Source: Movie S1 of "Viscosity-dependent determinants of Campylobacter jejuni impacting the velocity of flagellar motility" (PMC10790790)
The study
The authors grow Campylobacter jejuni, a bacterium with a single flagellum at each pole, in liquid media of different viscosities, film individual cells of wild-type and mutant strains, and measure their swimming velocity by video tracking.

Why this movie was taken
It shows the wild-type strain (81-176 background) at low viscosity, in Mueller-Hinton broth with no thickening agent (1 centipoise). In the paper's procedure, cells are grown as a standing culture for 24 h at 37 °C in low oxygen, diluted in the same medium, and placed on a slide under a cover slip. Imaging is dark-field with a 100x objective, in a single greyscale panel. There is no fluorescent marker or stain: bacteria scatter light and look bright on a dark background, and objects out of focus look blurred and dimmer. The file has 364 frames; no frame interval, clock or scale bar is given, so real speeds cannot be read directly from the frames.

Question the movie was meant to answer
How do individual wild-type cells behave in low-viscosity broth, in terms of whether, how and how fast they move?

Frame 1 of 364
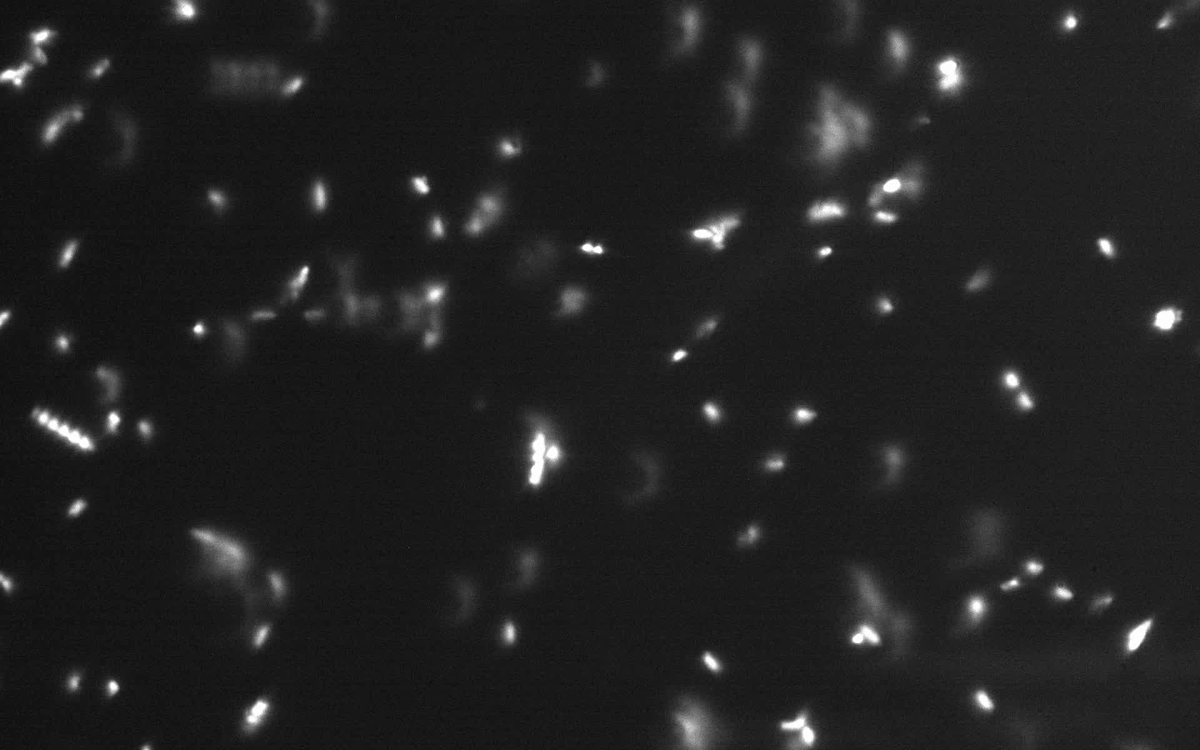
These are wild-type *Campylobacter jejuni*, slender helical bacteria with one flagellum at each pole. In each flagellum, a membrane-embedded rotary motor, driven by ions flowing down the membrane gradient (mainly protons, as far as is known), turns a hook and a stiff helical filament. From other work, cells avoid a tug-of-war by wrapping the leading filament around the body while the lagging one pushes from behind. Nearly all cells do this in viscous medium, but only about half in plain broth, where wrapped and unwrapped cells swim about equally fast, near 25 µm/s (PMC7332011). Cells reverse by stopping and exchanging which filament is wrapped, and the helical body helps the wrapped filament unwrap and may add thrust. Thin broth offers little resistance, so this movie tests how well that machinery swims without the viscous load in which *C. jejuni* is known to do well.

The population is dispersed through the fluid: dozens of mostly single, short cells lie in many orientations, some sharp and others blurred at other depths. A few longer objects show regularly spaced bright beads, probably successive turns of a helical body, although a chain of cells could look similar. Some cells touch in pairs or small clumps, perhaps undivided or adhering. One still cannot separate swimmers from drifting or stuck cells, and the filaments are not resolved, so motility remains to be shown.

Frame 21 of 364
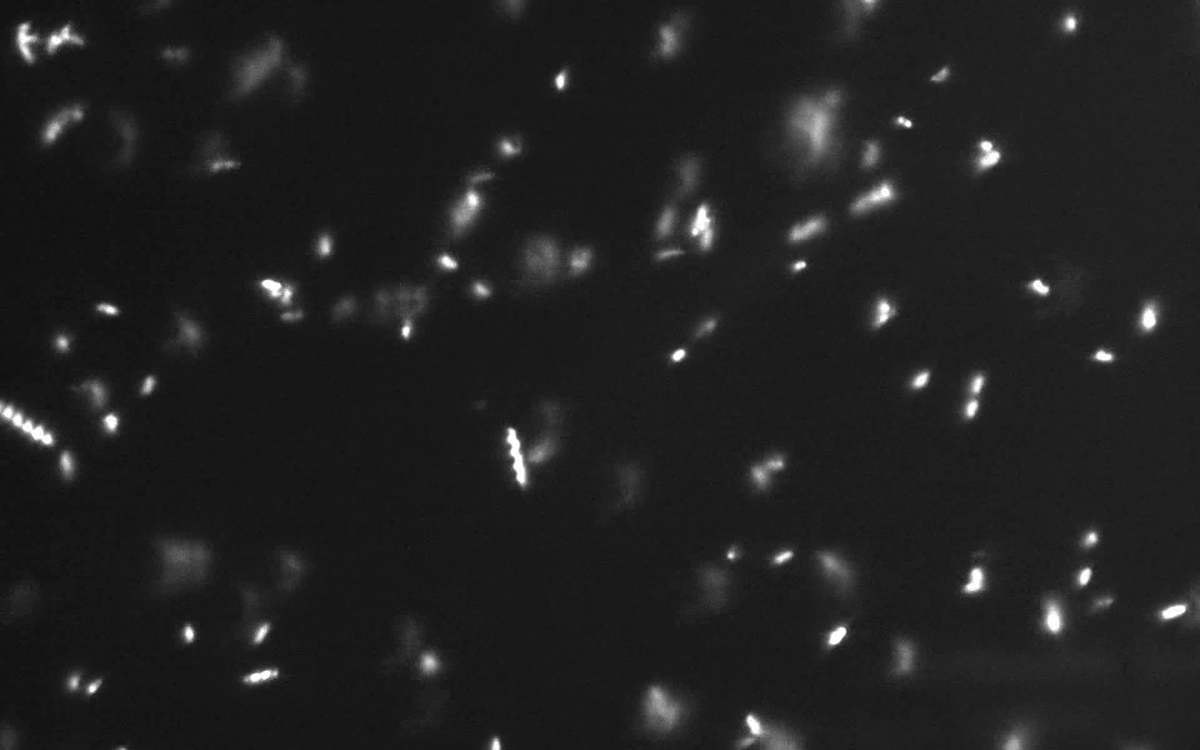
Many of these cells are swimming under their own power. Neighbours travel in different directions while others hold position, so bulk flow of the broth cannot account for the movement. One single cell right of centre covers roughly five to six body lengths along a smooth arc, and its body turns to follow its path. Near it, an end-to-end pair also curves, in the same rotational sense, and its two members keep their spacing. The pair is probably a dividing cell that has not yet separated, with enough flagellar thrust to carry both halves.

One single cell at lower left reverses. It runs about two body lengths along an arc, stops for a frame or so near frame 11, and backs along the same arc to where it began. Its axis swings by about 100° on the way out and unwinds on the way back, so the opposite pole now leads. The poles have probably exchanged roles, as known from other work, although the filaments remain unresolved.

Such arcs may come from swimming near the glass, since in other bacteria counter-rotation of filament and body bends the path into circles; unequal thrust from the two poles is an alternative. The reversing cell turns one way going out and the other way coming back. Motility is uneven: several cells barely move and may be stuck or have idle motors, while the long beaded cell at the edge shifts less than its own length.

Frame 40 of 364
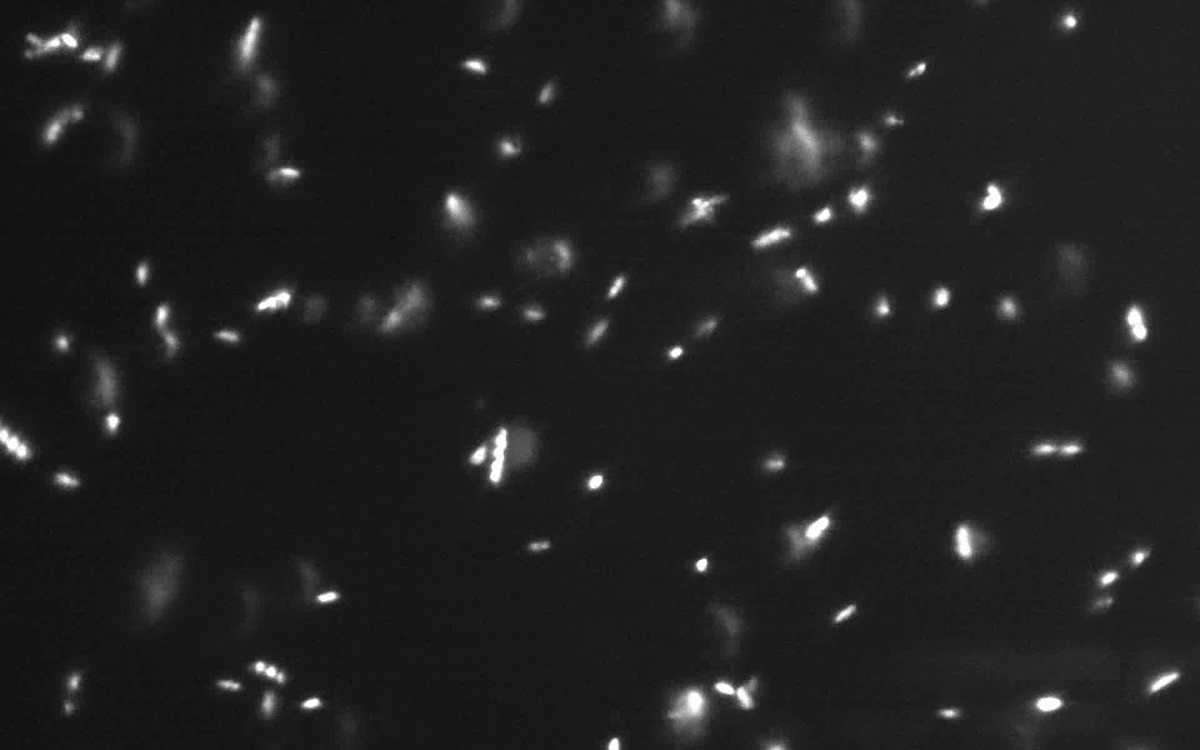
Swimming persists, and the arcs now turn in both senses. The end-to-end pair continues its curve, its axis swinging through roughly a right angle with the spacing between the halves nearly unchanged, which supports a physical link such as incomplete division. The bright single cell below it bends the same way. Another swimmer leaves a nearly stationary neighbour and curves in the opposite sense, so that apparent clump was partly chance overlap.

Mixed turning weakens my earlier explanation if all these cells are near one surface; circling at opposite glass surfaces or differing thrust from the two poles could produce both senses. At upper right, two swimmers cross in opposing directions and keep going, again ruling out flow. Some cells sharpen or blur as they travel, showing that they also move in depth.

The central long beaded cell mainly pivots, perhaps because it is tethered or its thrust is poorly aligned. No convincing reversal appears.

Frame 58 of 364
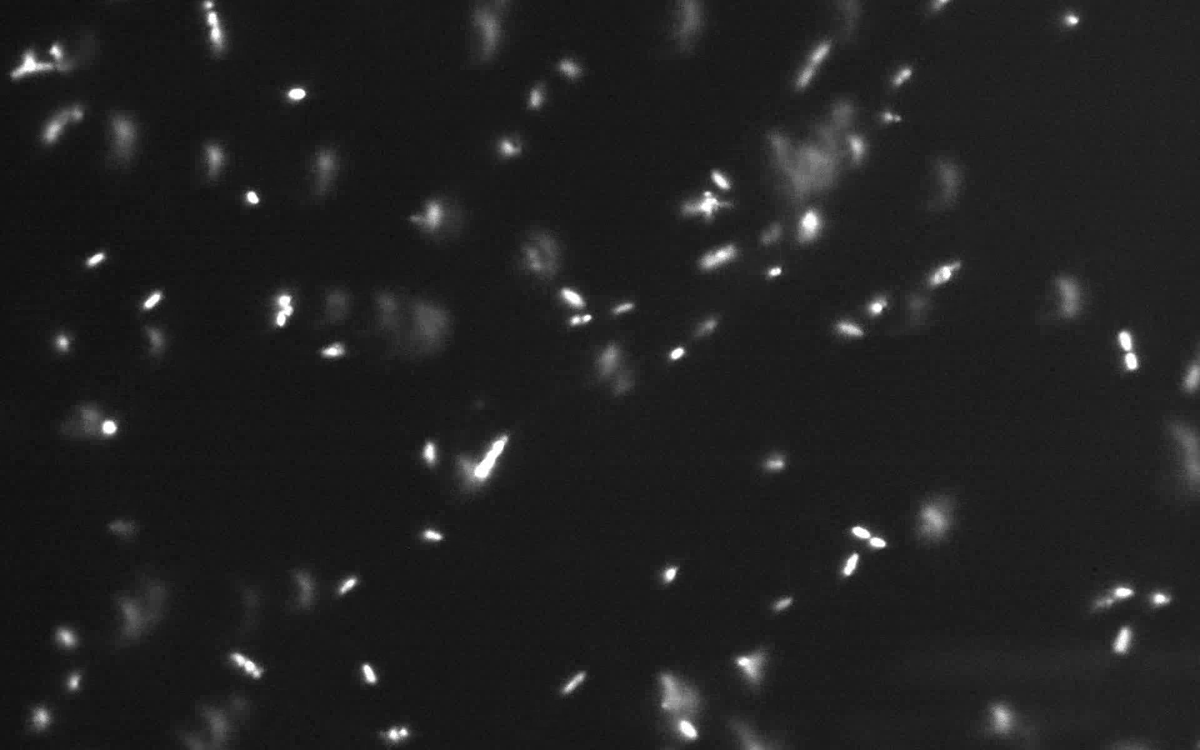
Wild-type cells keep swimming, but thrust produces very different travel from cell to cell. One single cell curves steadily past a small group, covering several body lengths, and probably emerges beyond it. A two-lobed cell, probably undivided, swings its axis by roughly 70° while advancing little more than its own length. Its lobes stay joined, so much of its flagellar work turns the body, perhaps because the motors at its two ends are unequal or misaligned. Another end-to-end pair leaves the view, turning in the opposite sense.

Both turning senses occur among cells that are sharp at the same time. This makes my suggestion of opposite glass surfaces less likely, unless the fluid layer is very thin, and favours differences in thrust between poles or in filament wrapping.

One blurred cell sharpens almost in place, then moves sideways, consistent with swimming through depth. The central long cell still only pivots, as tethering would predict, and several single cells remain fixed. I can follow no clear reversal.

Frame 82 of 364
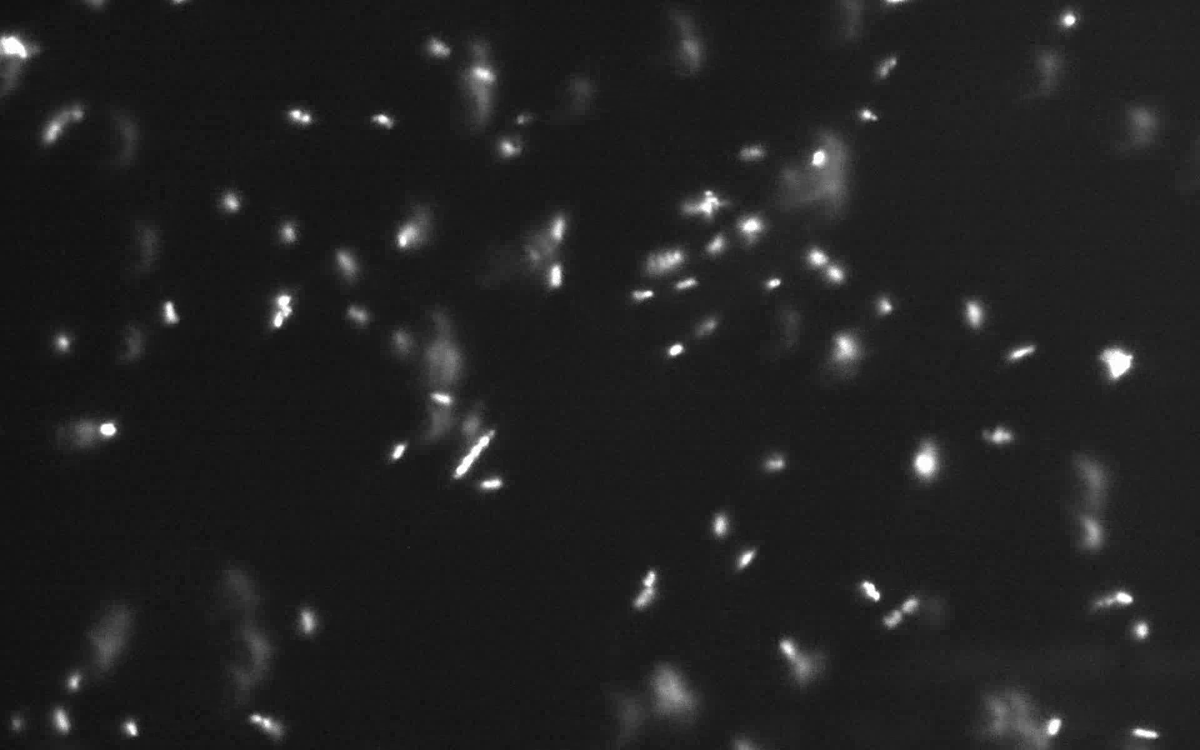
Swimming continues, and one wild-type cell now shows well-coordinated propulsion: it leaves a small group at right and travels about six body lengths along a gently curved path, with similar steps throughout. Its body axis rocks to either side of the direction of travel. That is probably wobble as the curved body counter-rotates against its flagella, since a helical body spinning off-axis would do this, but slight steering remains possible. A neighbour passes it going the opposite way, advances less with each step and blurs, so part of its motion probably turns into depth.

At lower left, a two-lobed body that had been rocking in place reverses near frame 66. It slides about one length one way, stops within about a frame, and backs off more than two lengths, lobes still in line and without turning around. Both directions are therefore available to a joined, probably undivided cell.

The other two-lobed cell, below the group at right, creeps steadily with little turning while a single cell overlaps it, and then the group opens up, so that contact was temporary. Another pair, at right, barely advances while its lobes merge and reopen in view, probably tilting out of plane; a third body then meets it. The long cell still only pivots.

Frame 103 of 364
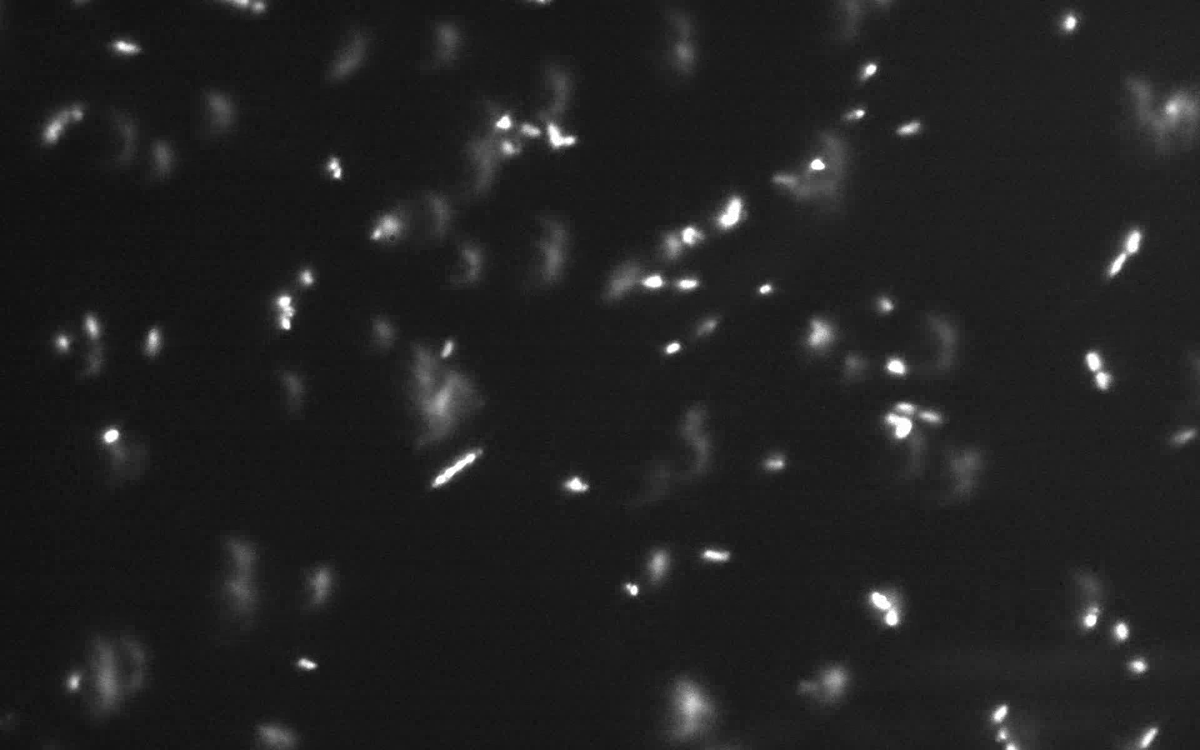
The wild-type cells still swim independently, and one encounter shows how a false pair can form. At right, a cell leaves a compact cluster while a separate swimmer follows a curved path of about four body lengths, catches up and lines up end to end with it. My inference of incomplete division is therefore safer for pairs tracked over time than for end-to-end alignment alone. One tracked pair above centre right keeps its spacing while advancing several body lengths and curving beside a nearly stationary bright body, so its halves are probably joined. Another, at lower right, opens into two bodies; that could be late daughter separation or the end of chance overlap.

A slow single cell at the lower right edge stops near frame 90 and backs up by about one length with its axis unchanged, a small reversal. In the upper part of the field, a compact attached cluster that had held its orientation begins to swing about a pivot near frame 95 and covers roughly a quarter turn. It is probably held to the glass at one point while an active flagellum drives it round.

The long cell pivots roughly 15–20°, but both ends also shift, which weakens my tethering explanation and fits weak or misaligned thrust, or passive drift.

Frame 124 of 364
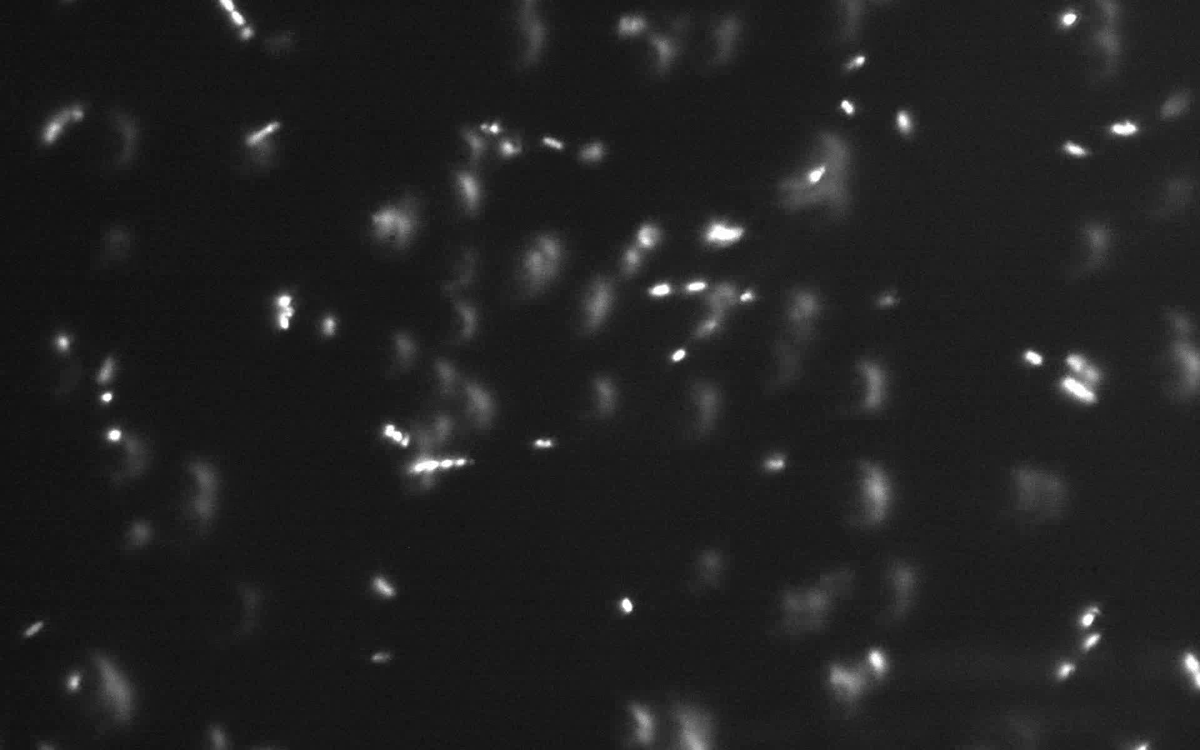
Wild-type cells keep swimming in the thin broth, and how much each advances still seems to depend on its own motors. At right, a single cell enters, advances in nearly even steps along a gentle curve and passes a two-lobed body without stopping. A longer, probably pre-divisional cell follows almost the same track, while the two-lobed body mostly turns in place. Three short cells at lower right, all in focus, differ too: one stays fixed, the next creeps, the third travels several body lengths. Depth alone therefore cannot explain the spread; idle motors or attachment to glass might.

Attachment need not stop a motor. The compact upper cluster now whirls steadily about its pivot, always in the same sense, and makes slightly more than one full turn, at about 18 frames per turn. Such one-way rotation cannot be random drift; a pinned cell with a working flagellum would produce it.

At the lower right edge, the slow cell that had backed up earlier advances again, stops near frame 112 and backs away along its own axis, so the same cell reverses more than once. A pair below and to the left of the three short cells, joined or overlapping at first, comes apart as one half blurs and the other swims on, so some "undivided" pairs are temporary.

The long cell pivots about 25° and shifts slightly, again consistent with weak thrust or drift.

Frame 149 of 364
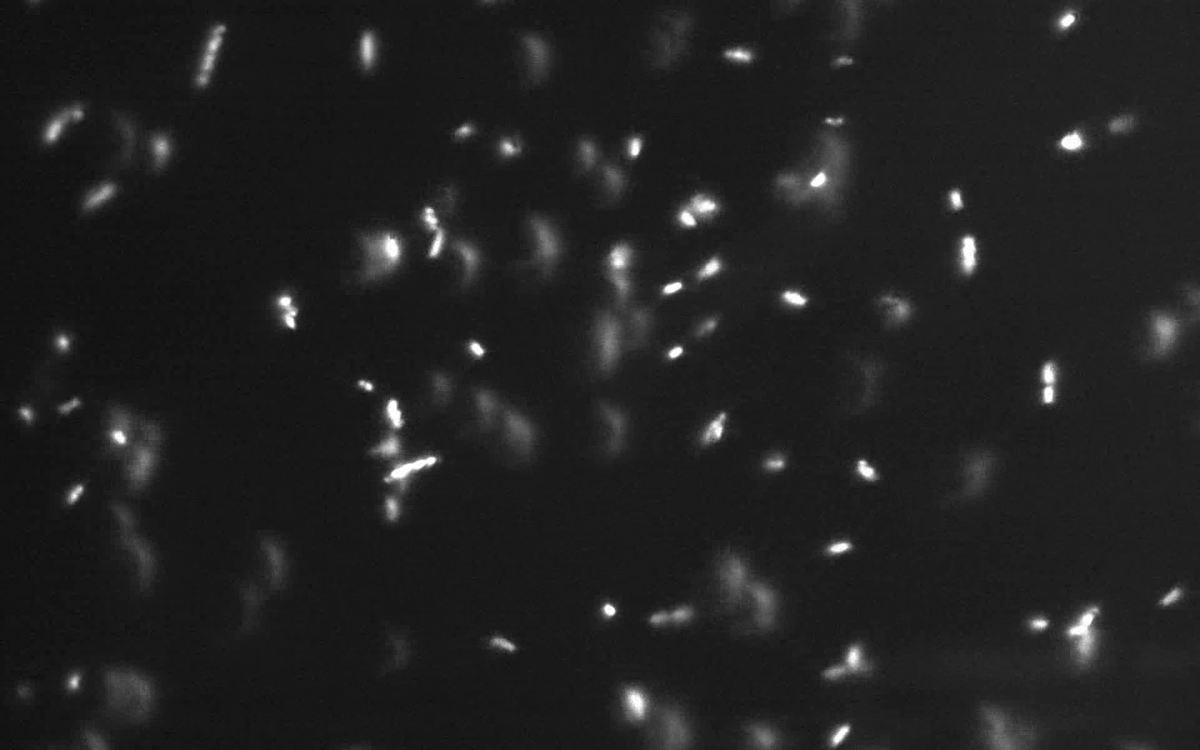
Wild-type cells keep swimming steadily, and one pair on the right now looks more coordinated than I assumed. A short cell leads and the longer, probably pre-divisional cell follows along one smooth arc of about four of the longer cell's lengths, with the gap between them almost unchanged. I treated them as separate swimmers; a link too thin to see, perhaps entangled flagella or incomplete separation, now seems possible, though matched speeds on a shared curve would look the same. Their two-lobed neighbour again turns much more than it travels, swinging about 50° while its constriction becomes clearer, as unequal or misaligned thrust might produce.

The compact upper cluster goes on whirling about its pivot for about one and a half turns, with the same sense and period, so one motor or group of motors is driving it without switching.

Nearer the centre, two blurred cells sharpen and then diverge over several body lengths, so swimmers also enter the focal plane. A cell between their paths stays fixed, arguing against bulk flow. The central long cell pivots and shifts slightly; another beaded one, at upper left, turns by roughly 50° with little advance, so poor net propulsion may be common among long forms. I follow no clear reversal among the free swimmers here.

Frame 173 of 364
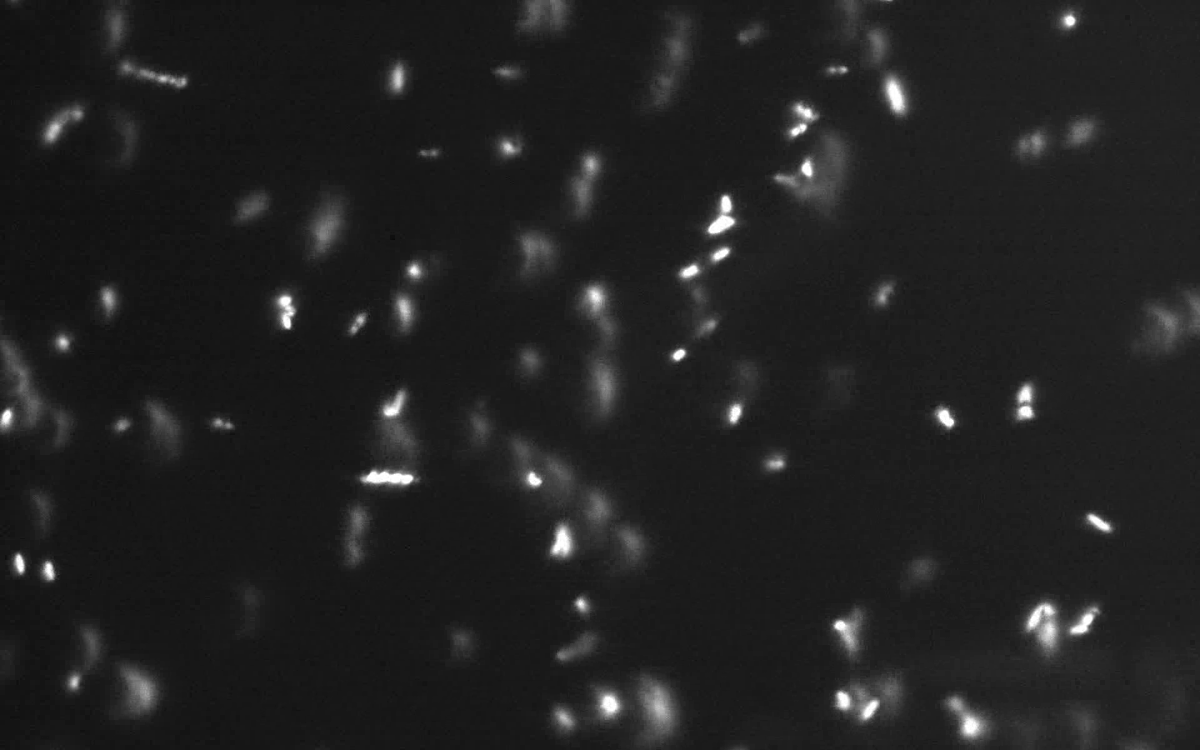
Wild-type cells keep swimming along smooth, separate paths, and the right-hand leader and longer follower still look coordinated. Together they advance about four more lengths of the longer cell with their gap nearly constant, even as the leader blurs. Such sustained matching makes a thin link more plausible, though still unproven.

Near the right edge, a fast single cell makes a clear reversal. It swims in over several body lengths, halts for only one or two frames near frame 155, then swims back out with its other end leading; its body never turns round, and no other cell is near enough to be mistaken for it. The switch is sharp and speed is regained at once, as expected if the two poles exchange roles.

The whirling upper cluster stops near frame 157, just as a single swimmer reaches it, and then keeps nearly the same orientation, so contact may have jammed it, though its motor could have paused by chance.

Below the leader and follower, a blurred cell sharpens, then passes the two-lobed cell and swings away faster, its path bending rather than backtracking. Single swimmers near the centre cover several body lengths while certain neighbours stay fixed. The beaded cell at upper left turns about 90° in one direction along a shallow arc, which suggests weak, unbalanced thrust more than random drift.

